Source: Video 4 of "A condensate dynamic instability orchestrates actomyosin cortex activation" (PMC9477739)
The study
The authors film the cortical layer, just beneath the plasma membrane, of C. elegans oocytes around the oocyte-to-embryo transition. Oocytes isolated from the mother can mature without fertilization, so they can be imaged by TIRF microscopy with a highly inclined light sheet (HILO). The authors follow F-actin and proteins that control its assembly, and test what they do using RNAi.

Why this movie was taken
It is part of the basic description of the cortex, with no RNAi. Two proteins are labelled at their endogenous genes: WSP-1::GFP (the worm N-WASP, which promotes branched actin nucleation) in green, and ARX-2::mCherry (ARP2, a subunit of the ARP2/3 complex) in blue. Overlap looks cyan. F-actin is not shown. There is one panel, showing one oocyte. The caption does not state the microscope; related figure images are TIRF. The printed clock (min:s) runs from 00:00 to 05:49 over 350 frames, about 1 s apart. Scale bar 10 µm.

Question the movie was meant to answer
Where at the oocyte cortex are WSP-1 and ARX-2 found, and how do the two signals change over time relative to each other?

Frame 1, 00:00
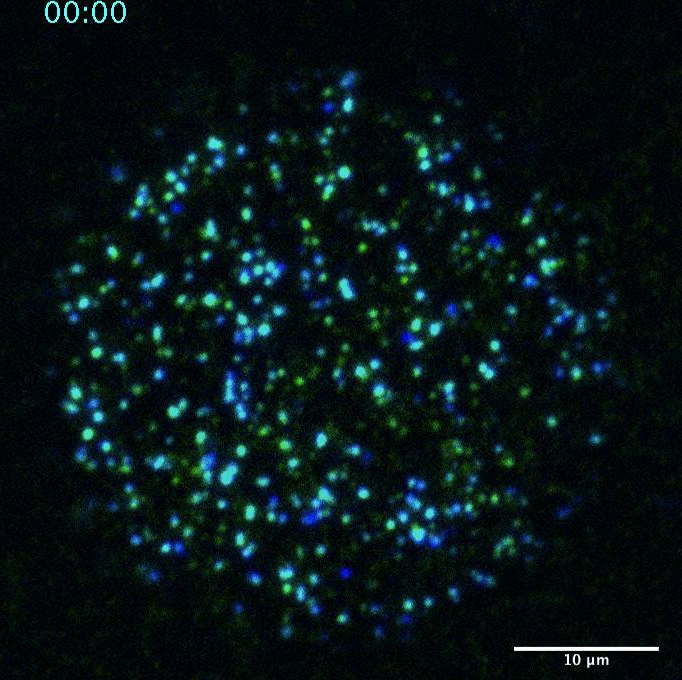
The oocyte is building the machinery for branched actin at many separate sites beneath its plasma membrane. WSP-1, the worm N-WASP, is normally held inactive until membrane-bound signals open it; in other systems these include Cdc42-GTP and phosphoinositides, although Cdc42 and the adaptor NCK-1 are reported to be dispensable for forming these puncta in the worm oocyte (PMC11648614). It then activates the ARP2/3 complex, tracked here by its ARX-2 subunit, which binds the side of an existing filament and nucleates a branch. ARX-2 should therefore partly report the branched network, but F-actin itself is not shown, so a continuous filament layer between the sites cannot be excluded. Around the oocyte-to-embryo transition, the cell must assemble a contractile actomyosin cortex, and the movie asks how activator and nucleator come and go relative to each other.

At this moment, about 300 compact puncta, mostly under about 1 µm, are scattered over the roughly 40 µm of imaged cortex, with little signal of either protein between them. Their composition varies: many contain both proteins, some faint ones are mainly WSP-1, and others are mainly ARX-2. Neighbours of different composition lie side by side, so the cortex is not in one uniform biochemical state. Probably each punctum runs its own cycle, with WSP-1 arriving first and ARX-2 outlasting it, but stable classes of puncta would look the same in one frame. Following single puncta will separate these.

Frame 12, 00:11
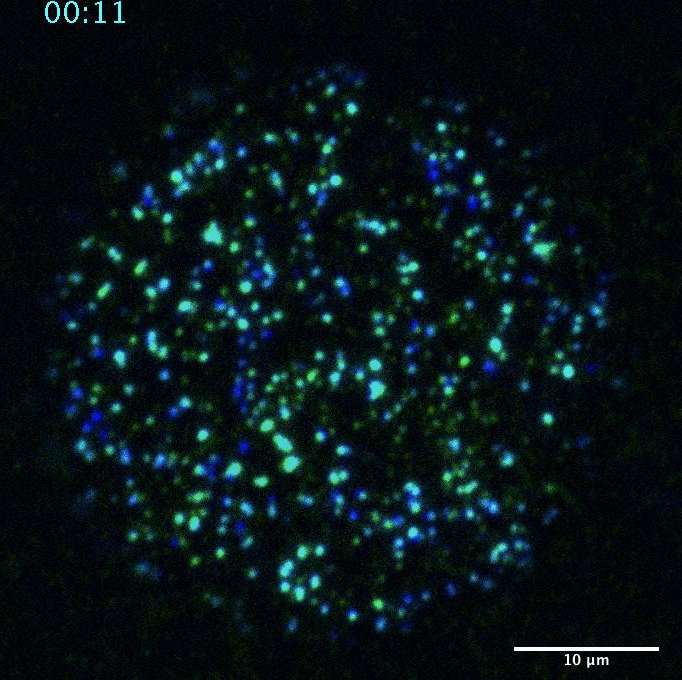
Individual puncta change composition within about ten seconds, and they do so in a consistent order, which favours the cycle over stable classes. Near the middle of the cortex, small WSP-1-dominated puncta brighten, and several gain ARX-2 while staying nearly in place, as expected if the activator gathers first and then recruits ARP2/3. Just beside them, a short row that began with both proteins loses WSP-1 and is left mainly as ARX-2, which then dims. Such opposite changes in neighbours argue against bleaching or focus drift.

ARX-2 probably lingers because ARP2/3 stays at filament branches after WSP-1 has gone. The growing branched network may itself help displace WSP-1, a negative feedback that would make each site self-limiting, but with F-actin unlabelled this remains a guess.

Neighbours also seem partly in step: an arc of young, WSP-1-rich puncta lies beside the ageing row, perhaps reflecting a shared local membrane signal. Across the cortex, puncta remain abundant, so new sites are roughly balancing losses.

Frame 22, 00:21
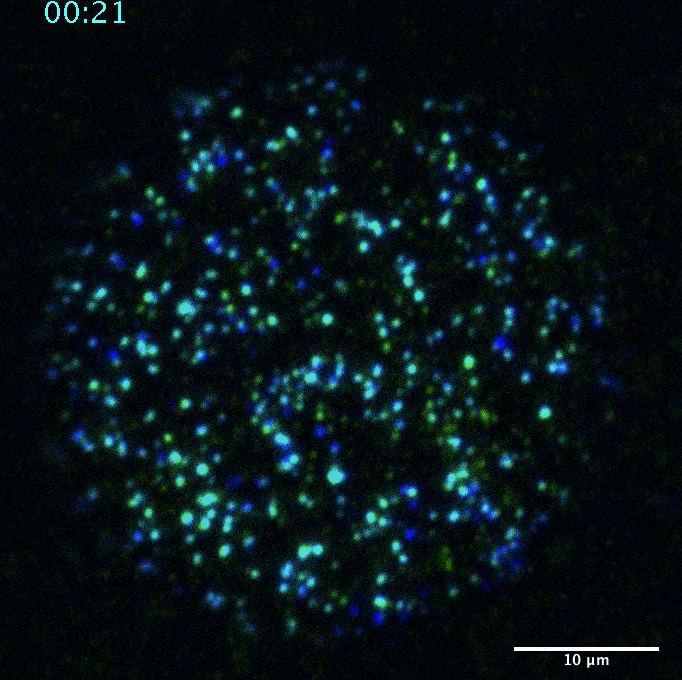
The puncta that were WSP-1-rich ten seconds ago have moved on to the ARX-2 phase, so the same sites can now be followed through successive steps of the cycle. Along the central arc, the small puncta gain ARX-2 while staying nearly in place, and several now carry proportionally less WSP-1. The older ARX-2 row beside them fades away within a few seconds, probably as branches come apart and ARP2/3 is released.

Larger puncta follow the same order. The bright cluster at the end of the arc first keeps both proteins, then shrinks and shifts toward ARX-2, while a large punctum in the upper left loses most of its WSP-1. Size therefore does not spare a site from turnover, although some bright puncta still hold both proteins, so timing differs between sites.

The arc's coordinated ageing supports locally similar start times, perhaps set by a shared membrane signal. New faint WSP-1 puncta elsewhere keep the population replenished.

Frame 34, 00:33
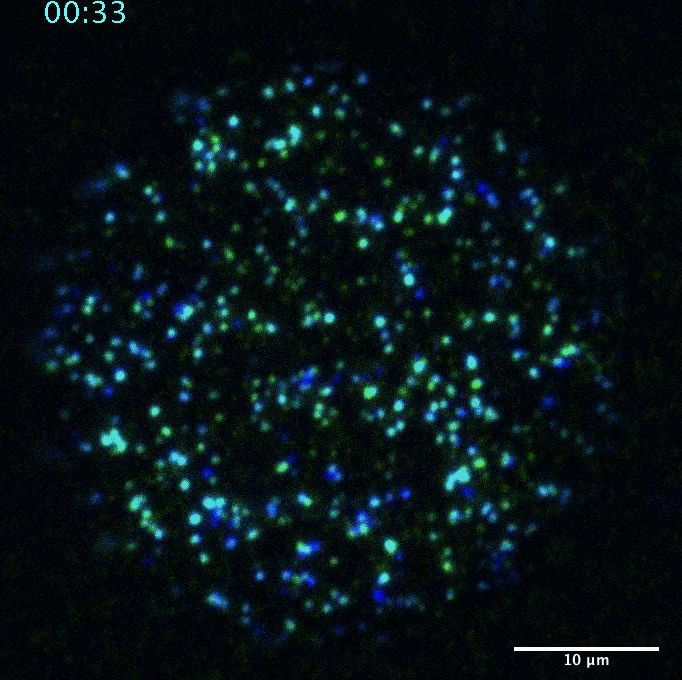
Each site's late phase can now be timed: WSP-1 leaves quickly and ARX-2 follows several seconds later. Along the left limb of the central arc, clusters that held both proteins at 00:21 become mainly ARX-2 by about 00:25 and have largely faded by 00:31. The large punctum below the arc takes longer, shrinking to an ARX-2-rich remnant. The ARX-2 tail probably reflects the time branches need to come apart once the activator stops driving new nucleation.

As the arc ages, the cortex to its right activates: faint WSP-1 puncta there brighten and many gain ARX-2. This could be a membrane signal spreading sideways, but independent local starts would look similar. At the end of the left limb one punctum goes against the trend: its WSP-1 holds steady while its ARX-2 falls, so it is relatively WSP-1-rich by 00:33. It may be a late lobe or a new start beside the old one. With puncta only about a micrometre apart across the cortex, a neighbour like this does not show whether used cortex can restart at once.

Elsewhere, losses and new starts still roughly balance.

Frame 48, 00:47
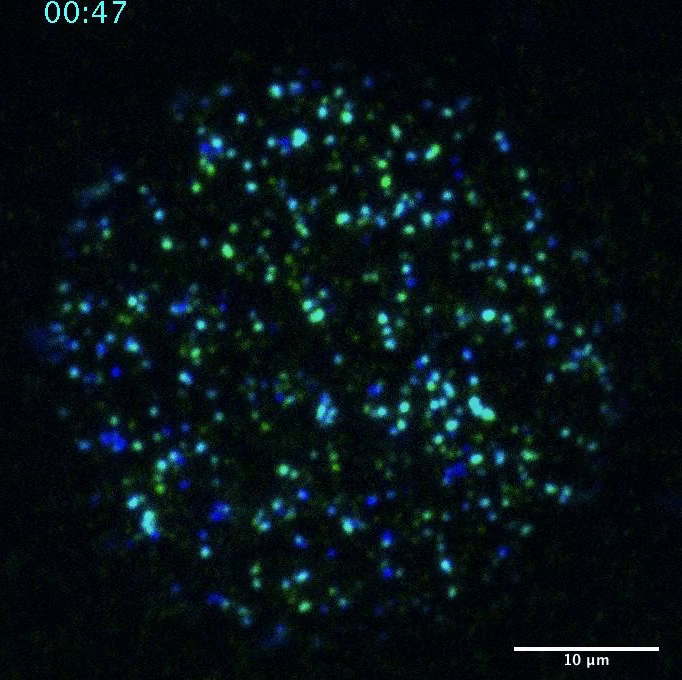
The largest sites now show the same switch as single puncta, though not always as one unit. Three multi-lobed clusters, at the left edge, the lower left and the lower right of the centre, lose most of their WSP-1 over roughly 5 to 10 seconds and are mainly ARX-2 by 00:47. The left-edge cluster starts from one lobe at about 00:41 and is ARX-2-rich throughout within about 3 seconds, so its lobes may share a membrane domain or an interlinked branched network. The lower-left cluster is staggered: one lobe is already ARX-2-rich at 00:33, when its neighbours still hold both proteins. ARX-2 is still strong once WSP-1 is largely gone, so ARP2/3 loss is a separate, later step.

Meanwhile small WSP-1-rich puncta below the old central arc brighten with ARX-2 into a compact cluster about 2 µm long, and others toward the lower left and right of centre do likewise.

Between the central and lower groups, an ARX-2 remnant fades by about 00:45 and faint WSP-1 puncta appear within about a micrometre. Puncta lie that close everywhere on this cortex, so the new ones say little about whether the used spot itself could restart.

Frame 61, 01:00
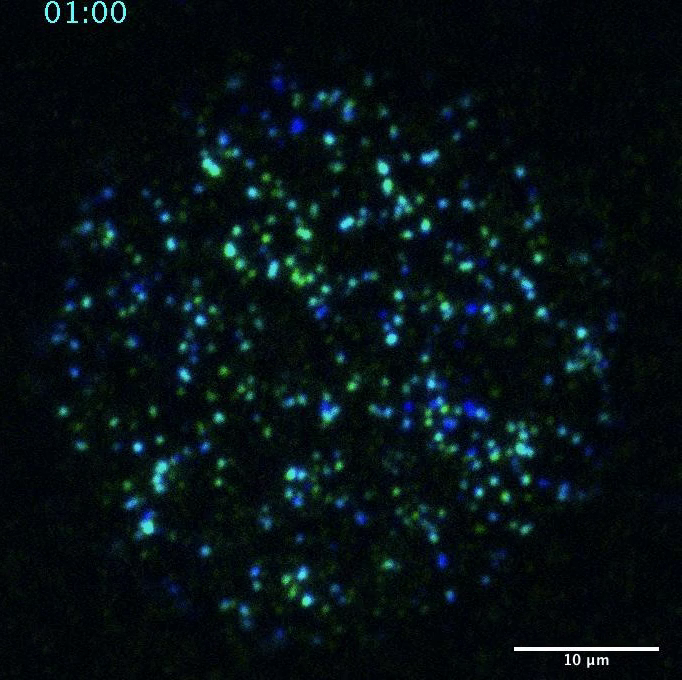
The oocyte's cortical sites complete the cycle in this interval: the three clusters that were mainly ARX-2 at 00:47 all fade out by 01:00, the one right of and below the centre by about 00:54. Other sites take their place in the ARX-2 phase. A large punctum near the upper margin loses its WSP-1, as does part of the elongated cluster right of centre.

In that cluster the inner lobe becomes mainly ARX-2 from about 00:55, while its outer lobe, initially richer in WSP-1, lags and still holds both proteins at 01:00. Clusters are probably closely spaced sites started slightly apart, each with its own timer. Staggered starts could also explain why the multi-lobed cluster near the centre holds both proteins through most of the interval, although its WSP-1 has fallen by about half by 01:00.

New sites activate meanwhile. Above and left of the centre, WSP-1-rich puncta brighten and some gain ARX-2, while the pair beside them ages. At the upper left, a WSP-1-rich group matures next to dimming ARX-2, so neighbouring sites can be at opposite ends of the cycle.

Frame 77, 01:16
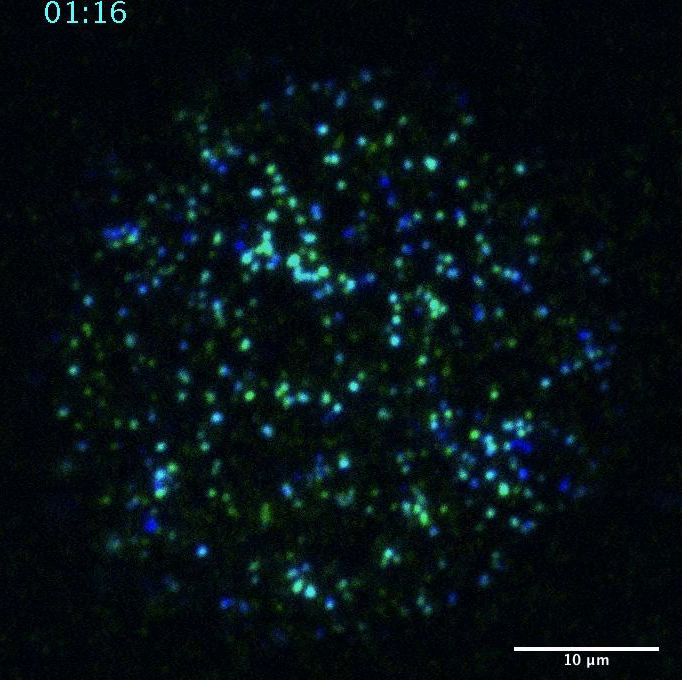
The cortical sites' growth phase now stands out: WSP-1 and ARX-2 build up together for several seconds before WSP-1 is lost. Above and left of the centre, the WSP-1-rich puncta of 01:00 gain ARX-2 and by about 01:08 form a bright chain that still holds both proteins at 01:16. This fits an inhibitor that acts with a delay, perhaps needing the branched network to accumulate first, though F-actin is not visible.

Older neighbours run ahead. A punctum at the chain's left edge becomes mainly ARX-2 by about 01:05 and keeps that tail for roughly 10 s. A bright pair to the upper right makes the same switch by 01:08, then dims. The multi-lobed cluster just below the centre also loses WSP-1 and then fades by about 01:08, so its persistence was only a delay.

Right of centre, a new WSP-1-rich group gathers, continuing replacement.

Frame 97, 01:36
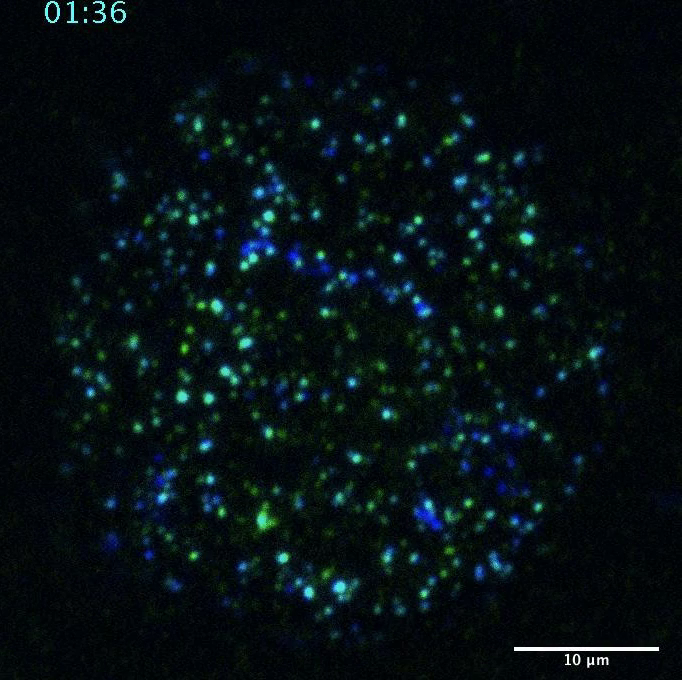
The cortical sites show a reproducible sequence: two clusters about 15 µm apart pass through it on nearly the same schedule. The WSP-1-rich group right of centre and another well below it both gain ARX-2 and become compact, mixed clusters by 01:23 to 01:26. Both then lose WSP-1 and are mainly ARX-2 by 01:33 to 01:36. Their WSP-1 had been gathering since about 01:05, so growth and switch together take about 30 s. That agreement would suit a delayed inhibitor built by each site's own branched network, though this is still inferred, and two clusters could match by chance.

Start times differ locally. The short column beside the first cluster switches by about 01:24 and is gone by 01:32. In the bright chain, the half nearer the centre becomes mainly ARX-2 by about 01:29, and the outer half follows by about 01:36 to 01:38. On opposite sides of the cell the later site is the outer one, which argues against a single wave crossing the cortex in one direction, although spread outward from the middle would fit.

The opening phase looks less fixed: below and left of centre, a faint WSP-1 patch lingers for over 10 s before brightening, still WSP-1-rich at 01:36.

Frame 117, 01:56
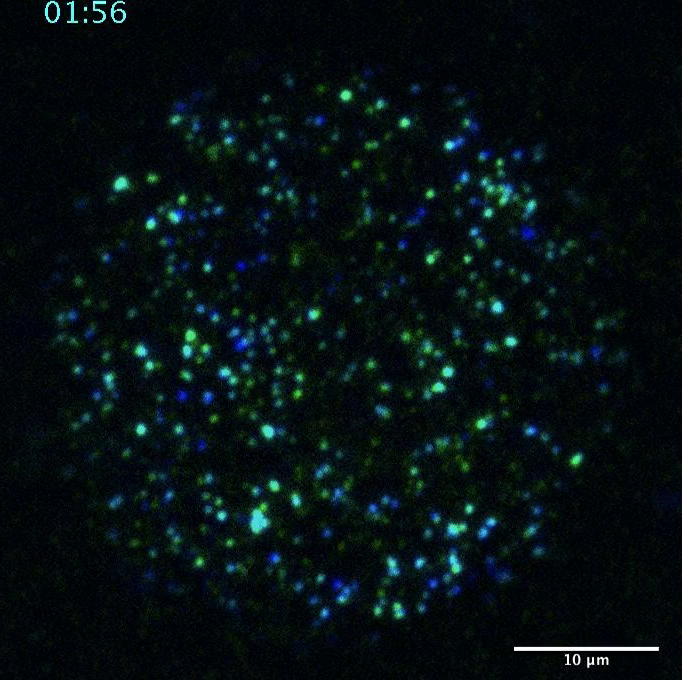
The cortical sites keep their order of steps but not a fixed duration. The lingering WSP-1 patch below and left of centre, faint since before 01:16, gains ARX-2, is a large mixed cluster by about 01:46, and still holds both proteins at 01:56, about 40 s after WSP-1 was first visible there, though it has begun to shrink. Probably inhibition must overcome continued WSP-1 recruitment there, or several staggered sites are blended together.

Elsewhere the late phase runs as before. The chain above centre and the ARX-2-rich cluster below and right of centre have largely faded by about 01:49, while a bright mixed punctum left of centre becomes mainly ARX-2 by 01:56.

Right of centre, WSP-1-rich puncta emerge by 01:46 and then gain ARX-2. Below them, faint WSP-1 puncta return to an area whose ARX-2 remnants had recently faded, so the region as a whole stays permissive even if individual spots do not restart.

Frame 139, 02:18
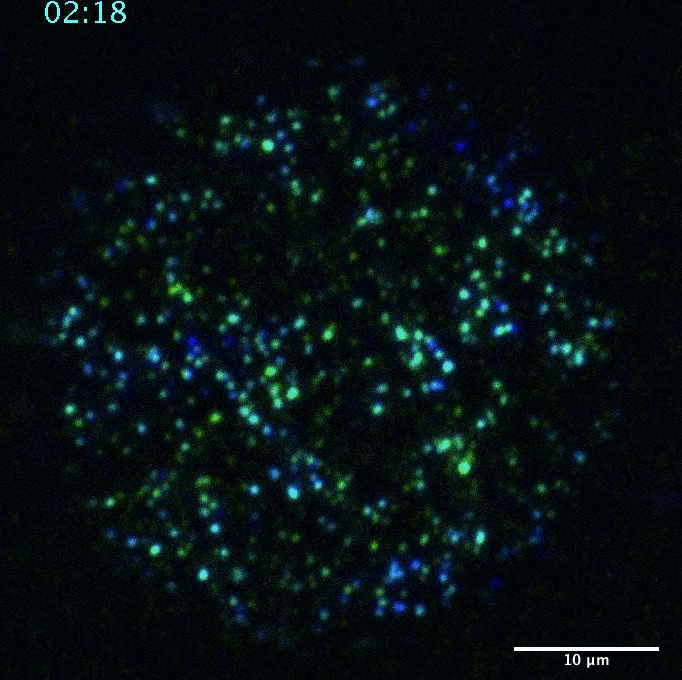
A large cortical site shuts down in two steps, with WSP-1 leaving faster than ARX-2. The cluster below and left of centre loses most of its WSP-1 within about 5 s, from 01:56 to 02:01, stays strongly ARX-2-rich until about 02:07, then fades by about 02:16. Its lobes switch nearly together, so a shared membrane domain or network fits better here than staggered sites. The abrupt exit suggests that WSP-1 recruitment collapses past a threshold, whereas the ARX-2 tail probably follows the slower dismantling of branches.

Other sites switch later: the large punctum above that cluster turns toward ARX-2 by about 02:14, and a cluster near the lower margin between 02:14 and 02:20, losing its WSP-1 over about 8 s.

Right of and below the centre, WSP-1-rich puncta brighten along a short row. One member was relatively ARX-2-rich at 02:07 and regains WSP-1 within about ten seconds. The brightest member is different: it has been gathering WSP-1 since about 02:00 and takes up much ARX-2 only from about 02:17, another slow opening phase.

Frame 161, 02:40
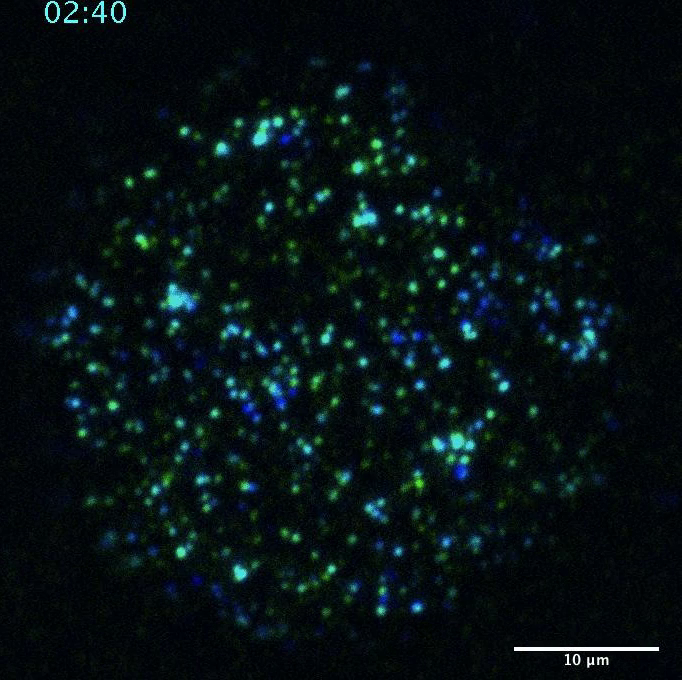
The cortical sites can grow quickly once ARX-2 joins. Left of the centre, a loose, WSP-1-rich patch that has been gathering since about 02:10 gains ARX-2 steadily from about 02:20, and by 02:29 it has become a lobed, mixed cluster roughly 2 µm across. WSP-1 keeps accumulating as ARX-2 arrives, almost doubling between 02:20 and 02:32, so recruitment probably feeds on itself; multivalent N-WASP assemblies do this in other systems, although merging of the patch's several puncta must contribute. ARX-2 begins to dominate the cluster's edge only at 02:40, about 10 s later.

Below and right of centre, the brightest punctum of the row becomes mainly ARX-2 by about 02:40, while neighbours within 2 µm remain mixed. Shared switching, as in the previous large cluster, is therefore not general: even adjacent sites can keep separate timing.

Elsewhere, the cluster right of centre loses WSP-1 by about 02:37 and then dims, and the lower group's ARX-2 largely drains away, while WSP-1-rich puncta brighten above the centre.

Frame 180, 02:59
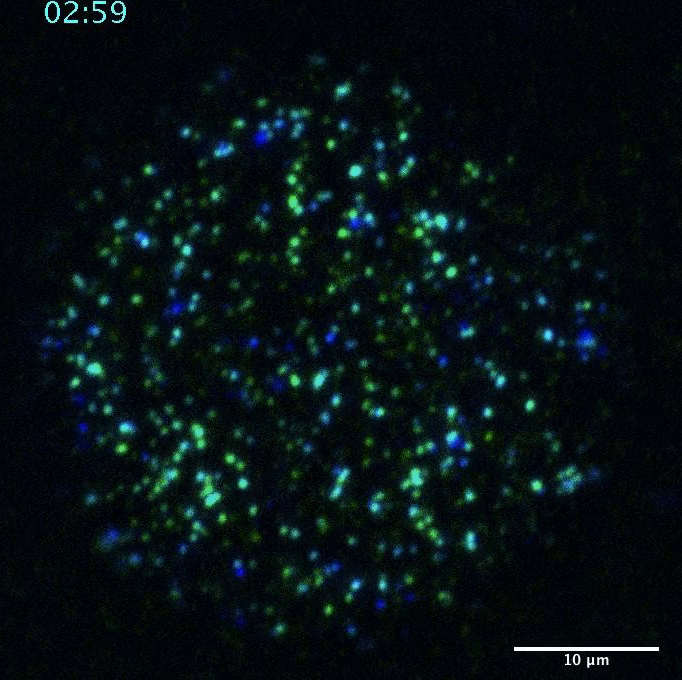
One of the oocyte's large cortical sites can now be followed from start to finish, and it takes roughly 50 s. The cluster left of centre, whose WSP-1 patch first gathered at about 02:10, loses WSP-1 from about 02:40, is almost purely ARX-2 by 02:50 to 02:53, and is a faint remnant at 02:59. It grew to about 2 µm and then shut down completely, so self-amplification does not make a site permanent; inhibition eventually wins, probably through the branched network. Clusters near the upper margin and right edge switch about ten seconds later.

The start of the cycle is clearest near the centre, where an elongated punctum stays WSP-1-rich until about 02:53 and gains ARX-2 by 02:59, beside a fading ARX-2-rich group. Across several micrometres at the lower left, many WSP-1-rich puncta also brighten together and begin acquiring ARX-2. Yet they remain mostly separate, so a shared regional signal may favour initiation without fusing sites.

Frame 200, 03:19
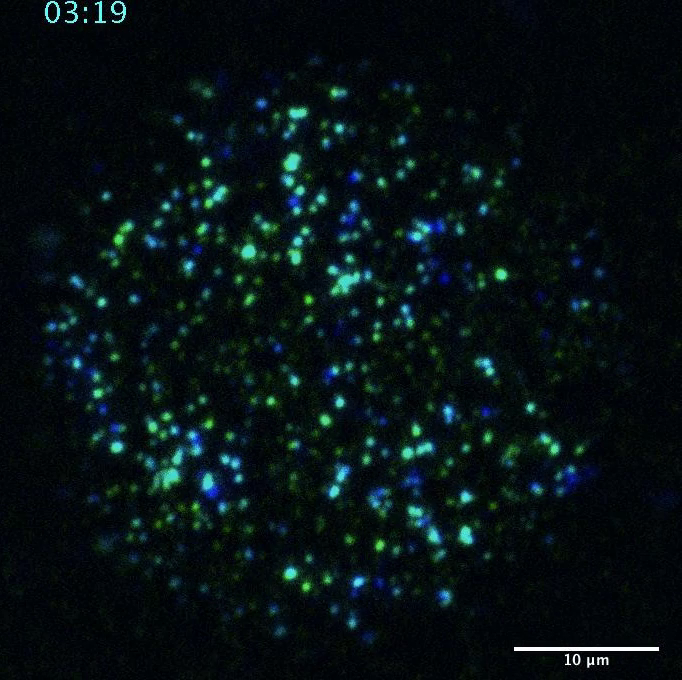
The oocyte's cortex can start a large site from a loose, weak gathering of WSP-1. Above the centre, a faint WSP-1 haze at 02:59 becomes a lobed, WSP-1-rich cluster about 2 µm across by 03:09 to 03:12, then gains ARX-2 and is clearly mixed by 03:16. Probably active membrane signals first hold scattered WSP-1 there, and cooperative, multivalent recruitment then concentrates it. A single punctum to its left follows the same steps, so both small and large seeds can commit.

The elongated punctum near the centre completes the opposite half: mixed at 02:59, it is mainly ARX-2 by about 03:13 and almost gone by 03:19. In the column above, one site loses most of its WSP-1 between 03:12 and 03:19 while adjoining sites stay mixed, so the inhibition can be confined to a micrometre or so.

At the lower left, some of the puncta that brightened together now form compact clusters. One is already turning ARX-2-rich on one side while its neighbour remains mixed.

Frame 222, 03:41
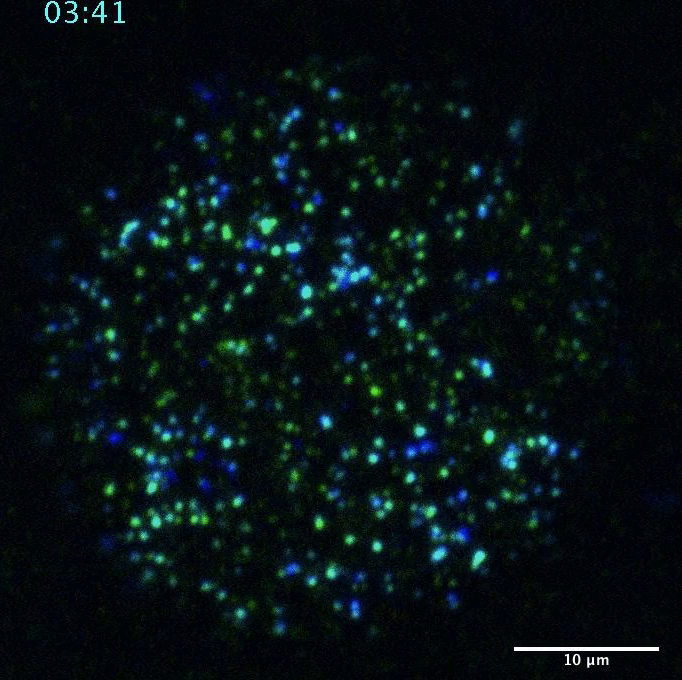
The oocyte's cortical sites keep their own clocks even without close neighbours. An isolated punctum right of and above the centre is WSP-1-rich at 03:19, mixed by about 03:26, and mainly ARX-2 by about 03:38. With no other bright site within a couple of micrometres, its inhibition is probably generated locally, which suits feedback from its own branched network.

The lobed cluster above the centre stays mixed for about 20 s before its body turns ARX-2-rich at 03:37 to 03:41. The lobes on its right still hold both proteins, so the switch is again staggered within a cluster. The large punctum farther left, still somewhat WSP-1-rich at 03:19, runs ahead and is ARX-2-rich by about 03:35, while a small WSP-1-rich punctum just below and left of the cluster grows and is mixed by 03:30.

At the lower left, the compact clusters become largely ARX-2 by about 03:34 and then dim, while a row of WSP-1-rich puncta brightens just below them. Activity may shift there through a spreading signal or independent starts. Left of the centre, a faint WSP-1 patch gathers from about 03:26 but is still clearly WSP-1-rich at 03:41, confirming that the opening phase can be slow.

